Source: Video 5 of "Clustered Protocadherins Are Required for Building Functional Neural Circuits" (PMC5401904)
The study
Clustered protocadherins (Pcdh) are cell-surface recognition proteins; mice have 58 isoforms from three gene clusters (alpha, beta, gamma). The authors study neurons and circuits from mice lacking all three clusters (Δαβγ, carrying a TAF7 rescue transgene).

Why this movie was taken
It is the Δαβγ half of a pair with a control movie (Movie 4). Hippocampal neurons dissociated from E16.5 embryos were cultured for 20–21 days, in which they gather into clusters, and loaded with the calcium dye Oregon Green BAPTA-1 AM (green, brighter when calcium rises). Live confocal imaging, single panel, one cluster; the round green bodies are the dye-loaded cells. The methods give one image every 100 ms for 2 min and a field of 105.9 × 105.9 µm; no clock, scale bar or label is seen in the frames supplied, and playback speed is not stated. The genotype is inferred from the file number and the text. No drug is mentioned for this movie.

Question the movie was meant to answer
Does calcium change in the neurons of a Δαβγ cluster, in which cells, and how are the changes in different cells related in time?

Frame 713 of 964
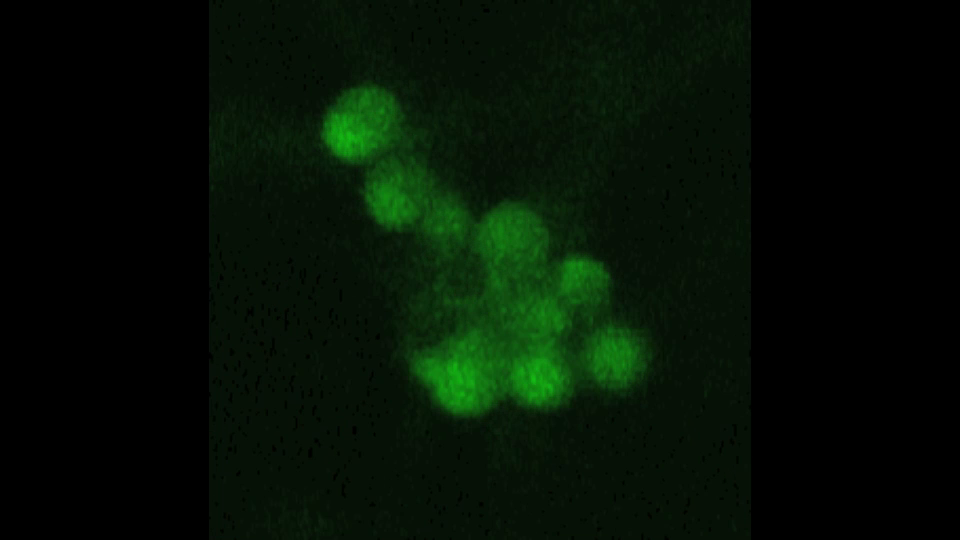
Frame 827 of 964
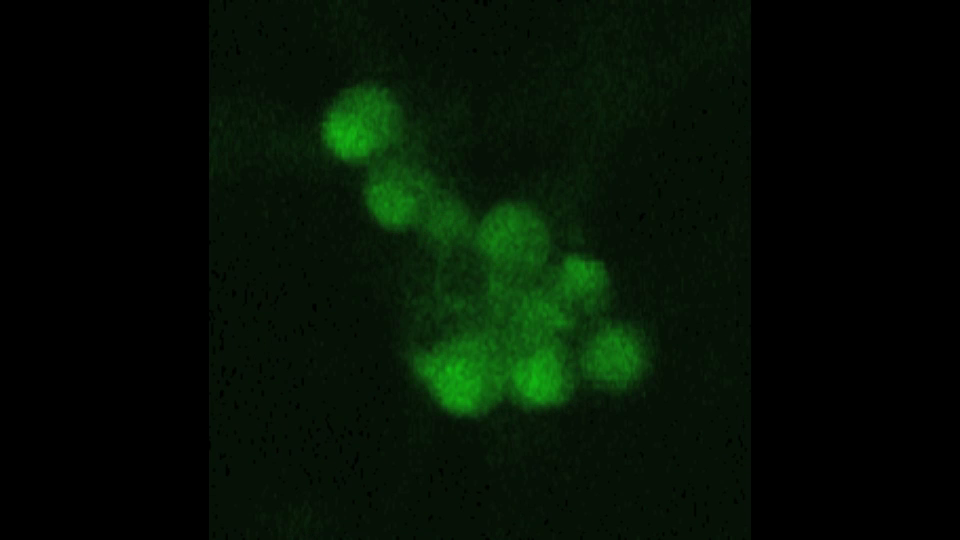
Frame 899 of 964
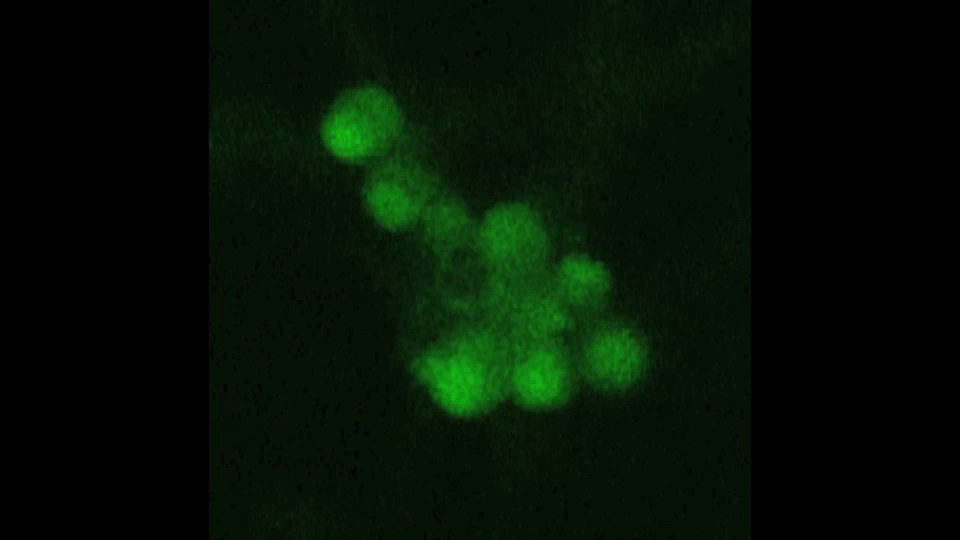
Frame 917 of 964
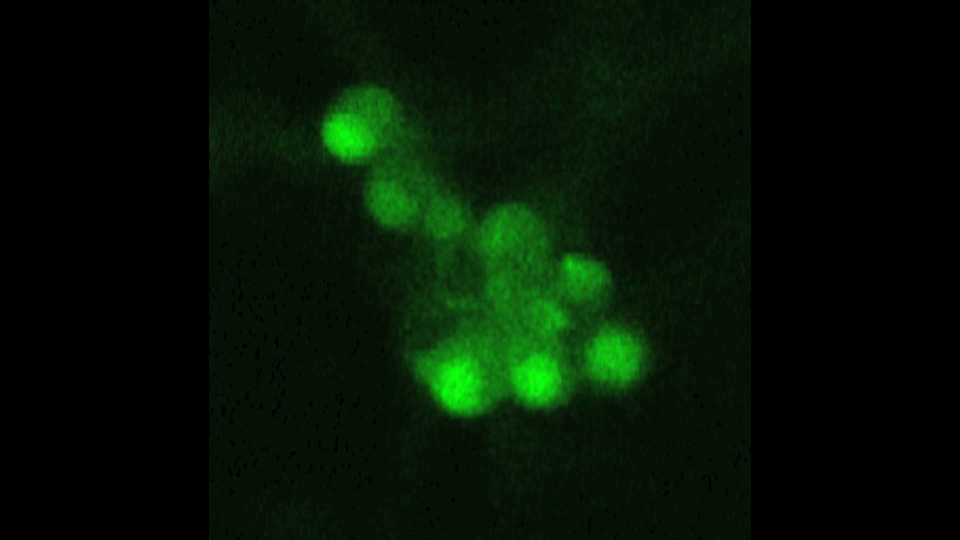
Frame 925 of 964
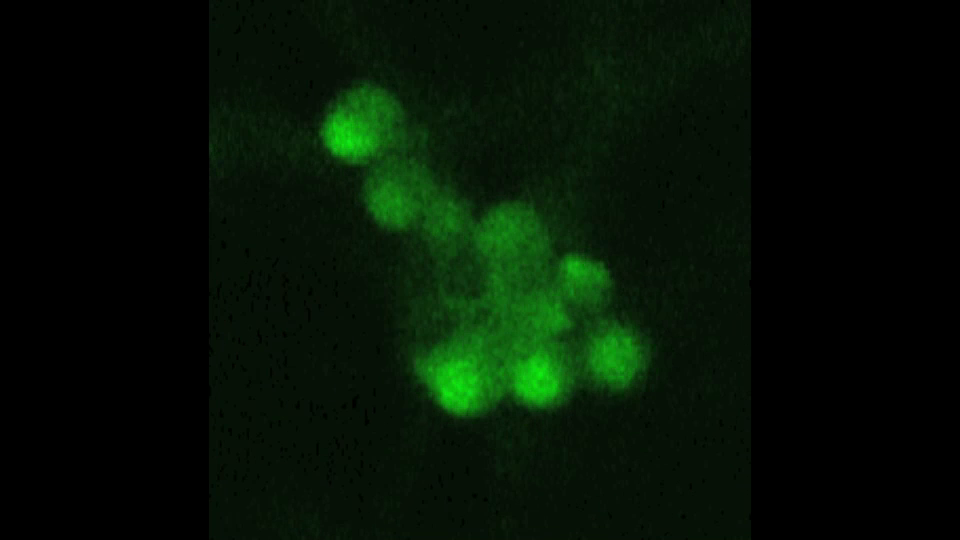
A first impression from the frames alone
One neuron firing alone shows a calcium ring first, then a lagging, slowly clearing core. Seen (note 15): at frame 791 the left basal neuron's periphery brightens by about a third as a complete ring and falls within about half a second. Its core rises less and stays raised for over a second, while neighbours stay near rest. The same order occurs at frame 605 and in the shared bursts. Because only one cell responds, two overlapping neurons are an unlikely explanation. Inference: calcium enters the cytoplasm with spikes and reaches the nucleus later, where it clears slowly. Note 15 gives the surround's decay as under a second, so the nucleus could sum closely spaced events that the cytoplasm treats as separate. Nuclear calcium is known to regulate activity-dependent transcription.

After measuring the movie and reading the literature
Calcium lights a neuron's rim, lingers in core
When one nerve cell in the cluster fired on its own, its outer shell flashed for about a quarter of a second while its round centre, probably the nucleus, brightened less but stayed bright for about a second; a slower centre was also seen in neighbouring cells and in most, but not all, measured cells of a control movie.

The limits come first. There is no nuclear stain and no second calcium sensor, so calling the core a nucleus is inference. The clean solo case is one event in one cell. No onset lag is resolved in it, because the core is already up in the same 132 ms sample as the ring.

What is seen is nevertheless clear. At frame 791 one lower-left neuron brightens as a closed ring with a round, off-centre dark hole. The ring rises 47% over background-corrected rest and falls with a time constant of 0.22 s. The core rises about 12%, holds for about 0.6 s, and falls with a constant of 0.87 s, unclipped. The late core signal is three times the largest excursion at rest. Other cells are quiet apart from a central one ending its own event. The core was slower in 5 of 5 fitted events of this neuron, though 605 is less hollow and two bursts are clipped. In four other cells it was slower in 11 of 12 burst comparisons.

The control movie repeats this only partly. The core outlasted the rim in 5 of 8 cells, with two events each in two of them; two were inconclusive and one, with 11 events, showed no difference. The rim exceeded the core at first in only 1 of 8. So a slower core is not special to the mutant, but the striking hollow ring is largely confined to the mutant cluster in these two movies, and focus, dye load or event size could explain that.

The best explanation is cytoplasmic entry, spread to the nucleus and slow return. A first-order filter of the ring reproduces the core better than a scaled copy (R2 0.95 against 0.69). Fitted on earlier frames, it predicts event 605 well (0.87) and 791 only moderately (0.58, scaled copy 0.00); for 791 it expects a higher, shorter core than seen. In four other cells it wins clearly in two and slightly in two. Dye behaviour in the nucleus could contribute. Summing of spaced events and any effect on transcription are untested.

The source paper does not report this: its calcium section treats whole cells, Fig 4B circles whole somata of this cluster, and Fig 5 and Supplementary Fig 4 hold nothing sub-cellular. The phenomenon is known. In cultured hippocampal neurons, evoked calcium reaches the nucleus later and smaller (PMC9795003), and uncaged calcium crosses the envelope freely (PMC1950097). What remains new is a spontaneous example in a mutant culture. Its main use is as a caution that whole-soma traces mix two time courses.

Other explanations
1. Two overlapping neurons (about 5%): against, ring and core respond together in the solo event and the core sits in the ring's hole; 4 other cells behave alike. Not excluded by stain.

2. Clipping or dye effects (about 8%): clipping is excluded for 791 and 149 but distorts the large bursts. High-affinity dye, or different dye behaviour in the nucleus, could change amplitude and tau and cannot be tested here.

3. A slow dye-rich compartment that is not the nucleus (about 5%): not excluded without a stain; less simple given size and shape.

4. Confocal blur: can explain part of the immediate core rise and so hide an onset lag, not the slower decay; the fit assigns 1-3% direct bleed-through in this cell, up to 23% in others.

5. Frame repeats or movement: no repeated decoded frames; the change is confined to one cell and reverses.

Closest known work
Nearest: PMC9795003 (opened by keyword passages): cultured hippocampal pyramidal neurons, fura-2; the rise appears in dendrites, submembrane, centre, then nucleus, with nuclear flux smaller and later (peak 0.6 s against 0.2 s). Same order and kind of cell; there the events are evoked, the imaging widefield and the nucleus selected. Left as new: only that it is seen in spontaneous, including solo, events in Pcdh-null clusters, as a ring and slow core by confocal.

PMC1950097 (opened by passages): uncaged calcium crosses the nuclear envelope of hippocampal neurons with no measurable delay at 2.5-11.6 Hz. Supports the route, but its nearly identical kinetics on both sides differ from the ring and core here.

PMC3403568 (opened, a short abstract): non-infolded nuclei as calcium integrators, infolded ones as frequency detectors.

PMC2718706 (search abstract only): nuclear calcium controls a large gene pool. PMC6666017 and PMC3127091 were not available.

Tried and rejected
Scaled ring as the core signal (R2 0.69 against 0.95; held out 0.68 against 0.87 at 605 and 0.00 against 0.58 at 791). Core placement as the cause. Clipping as the cause for 791 and 149. An onset lag at 791: not resolved. A mutant-only effect: not supported, since 5 of 8 control cells have a longer-lasting core. My first control measure used a ring mask and core position chosen on one event; its radial profile around the core at frame 67 was flat, not hollow, so I replaced it with geometric masks in 8 cells, which narrowed the claim. Extra nuclear summation: no direct test. Other searches gave no closer paper.

